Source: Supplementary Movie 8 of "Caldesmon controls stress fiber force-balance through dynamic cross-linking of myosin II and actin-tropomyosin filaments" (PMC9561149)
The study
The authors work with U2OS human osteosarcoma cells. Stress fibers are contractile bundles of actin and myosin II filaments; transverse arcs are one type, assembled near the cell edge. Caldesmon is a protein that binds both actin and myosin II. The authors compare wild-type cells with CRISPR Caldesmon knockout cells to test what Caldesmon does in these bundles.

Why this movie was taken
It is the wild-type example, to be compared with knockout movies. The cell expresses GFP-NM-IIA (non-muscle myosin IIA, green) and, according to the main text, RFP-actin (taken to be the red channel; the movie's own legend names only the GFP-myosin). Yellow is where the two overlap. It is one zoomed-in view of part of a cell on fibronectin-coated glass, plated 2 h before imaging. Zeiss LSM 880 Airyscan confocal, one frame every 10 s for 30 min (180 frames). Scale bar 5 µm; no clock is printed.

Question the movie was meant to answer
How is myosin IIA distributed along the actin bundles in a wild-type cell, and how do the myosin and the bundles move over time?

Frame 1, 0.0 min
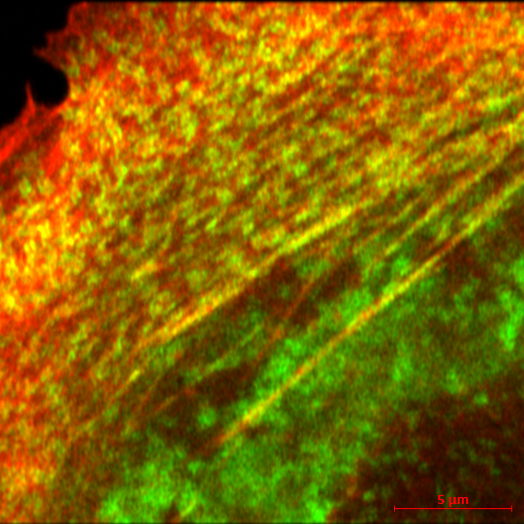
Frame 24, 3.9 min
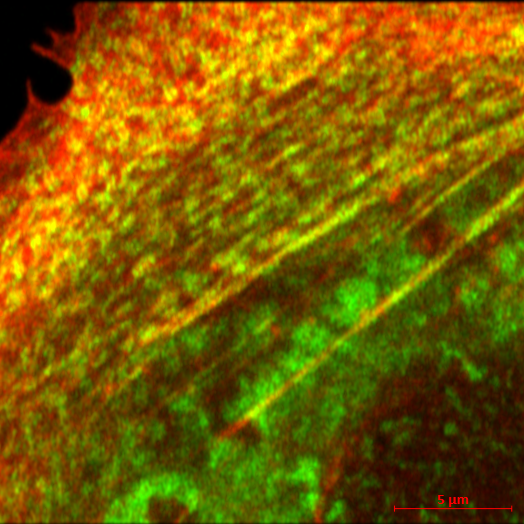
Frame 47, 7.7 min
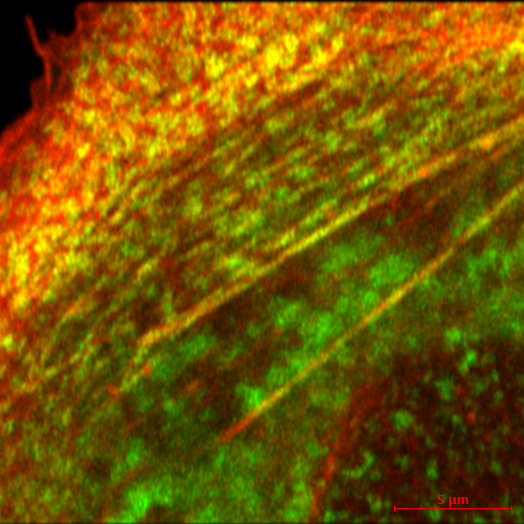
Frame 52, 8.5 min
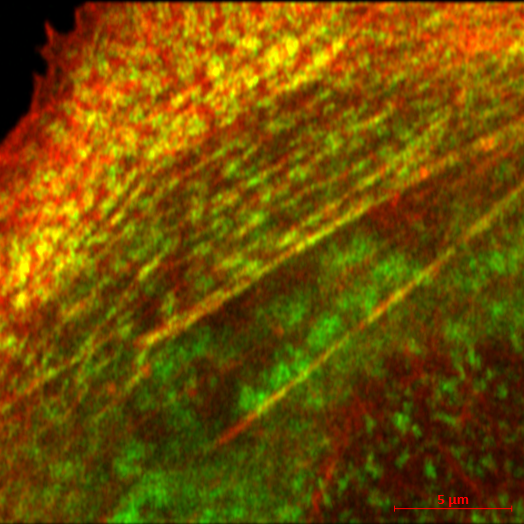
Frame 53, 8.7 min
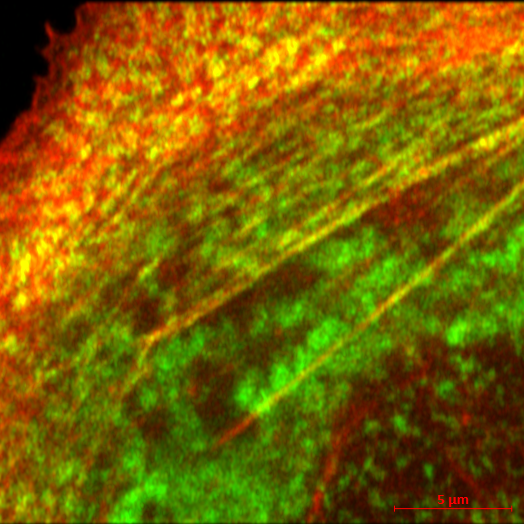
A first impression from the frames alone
A large myosin-excluding body travels edgeward over two straight stress fibres without bending them. Seen: the border of a region poor in myosin haze advances about 10 µm. It crosses the inner fibre from about 17.4 min and the outer bundle by 29.7 min, and both fibres stay straight and laterally fixed. Fixed myosin IIA puncta and the fibres stay visible inside its outline. Established: a nucleus is often coupled to actin through LINC complexes and perinuclear cap fibres, whereas basal fibres can be independent of it. Inference: the body, perhaps a nucleus sliding or flattening as the freshly plated cell spreads, moves above a mechanically separate basal layer and against the inward lamellar flow. The background does not mention it.

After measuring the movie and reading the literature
A nucleus-like body glides over fixed stress fibres
In one cell a large rounded body, most likely the nucleus, moved about 8-9 micrometres toward a nearly still cell edge in half an hour, passing over two straight contractile cables that stayed within about 0.4 micrometres of their place.

The deciding tests, a nuclear marker and a z-stack, do not exist for this movie. The count is one cell and two fibres.

In that cell something large does travel. A rounded zone lacking diffuse myosin enters from the lower right and moves up and left for the whole half hour. Its border advances about 8 µm before a small dark patch merges with it and inflates the last frames. A fixed intensity level gives the same steady motion. Fitted radius stays at 6.4-8.2 µm, and the actin channel is dimmer inside the same outline, so this is exclusion of cytoplasm by a body.

The two straight fibres do not go with it. The inner one varies by at most 0.38 µm with no net shift; the outer varies by 0.34-0.42 µm and ends about 0.3 µm inward, the opposite way. The trackers recovered imposed shifts of 0.13 and 0.25 µm. Arcs nearby move inward by 1.3-1.6 µm, while the visible cell edge is nearly still. So the motion is not simply the cell advancing.

Three results go against a tidy reading. The layer under the body is not all fixed: puncta and a short actin strand drift its way by about 2-3 µm, roughly measured. Brightness steps correlate weakly with area steps (0.30), with steps near frames 136-139, so focus contributes something, although the largest jump left the outline unchanged. And the trailing border is unseen, so flattening in a recently plated cell may contribute.

The nucleus is the simplest identity, by size, shape and exclusion of both labels; this is inferred. Separation from the two straight fibres is seen. Its cause, and any role for LINC links, is untested.

It did not repeat in the two other myosin movies, both knockout cells: the same fixed level moved little there. Two Lifeact movies cannot show the nucleus. No second wild-type myosin movie is available.

The source paper does not report it. Supplementary Fig. 11b appears to show this very cell, as one still plus a kymograph of the lamella; Fig. 6d also follows only the lamella.

The behaviour is familiar. U2OS nuclei have been filmed moving over ventral cortical fibres (PMC7877910), and moving fibroblast nuclei are reported not to connect to immobile ventral fibres (PMC9120458). What remains is one example of edgeward motion against arc flow over existing straight fibres: real, modest, and needing a marked nucleus.

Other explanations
1. Nuclear flattening or spreading as main cause (about 0.12; a contribution is likely). For: plated 2 h earlier; nuclei flatten during spreading (PMC8730821); trailing border unseen; the cell edge hardly advances, so simple forward carriage with the cell is not shown. Against: fitted radius does not grow, but that is a partial arc.
2. Focus drift along a sloping nuclear surface (about 0.1). For: brightness-area correlation 0.30, steps near frames 136-139, no z data. Against: fibres stay narrow, near-monotone motion over 8-9 µm, unchanged area at the largest jump.
3. Vacuole or other organelle (about 0.08). For: no marker, small dark patches nearby. Against: over 155 µm² in frame before the patch joins, no bright rim.
4. Stage or whole-cell shift: rejected; fibres fixed, outer bundle net 0.3 µm the other way.
5. Bleaching or threshold: rejected as the cause; a fixed level gives the same motion, and contrast persists.

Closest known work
PMC7877910 (passages opened), nearest. Same: U2OS, NM-IIA and actin, H2B-marked nucleus moving over ventral cortical fibres anchored at adhesions; NM-IIA pulses under the nucleus; subnuclear fibres described as largely LINC-independent. Differs: thin fibres formed under the nucleus, not passage over existing straight fibres. 
PMC9120458 (passages opened). Same: nucleus moves relative to immobile ventral fibres it does not connect to. Differs: fibroblasts, rearward motion with dorsal cables, ER shielding. 
PMC8730821 (passages opened): nuclear flattening in spreading, a rival cause. 
PMC8043254 (abstract opening only): dorsal cables move nuclei rearward. 
Left as new: one instance of edgeward motion, against local arc flow and toward a nearly still edge.

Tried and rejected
A border pause specific to the outer bundle: slowing also occurs at frames 31-70 away from any fibre. Fibre loss caused by the passing body: inner-fibre red falls gradually from the start (end segments 82 to 52 and 87 to 37; whole field 136 to 83), not timed to arrival; its green falls too. Automatic outer-bundle tracing failed twice (whose control did not recover imposed shifts); replaced by the controlled fit in a check. An earlier third outer site read 1.19 µm through a neighbouring bundle. Many erf border fits failed or locked on fibres. First edge tracker gave a constant; replaced in a check. I withdraw my earlier suggestion that the nucleus is simply moving forward with its cell: the edge in view hardly moves.

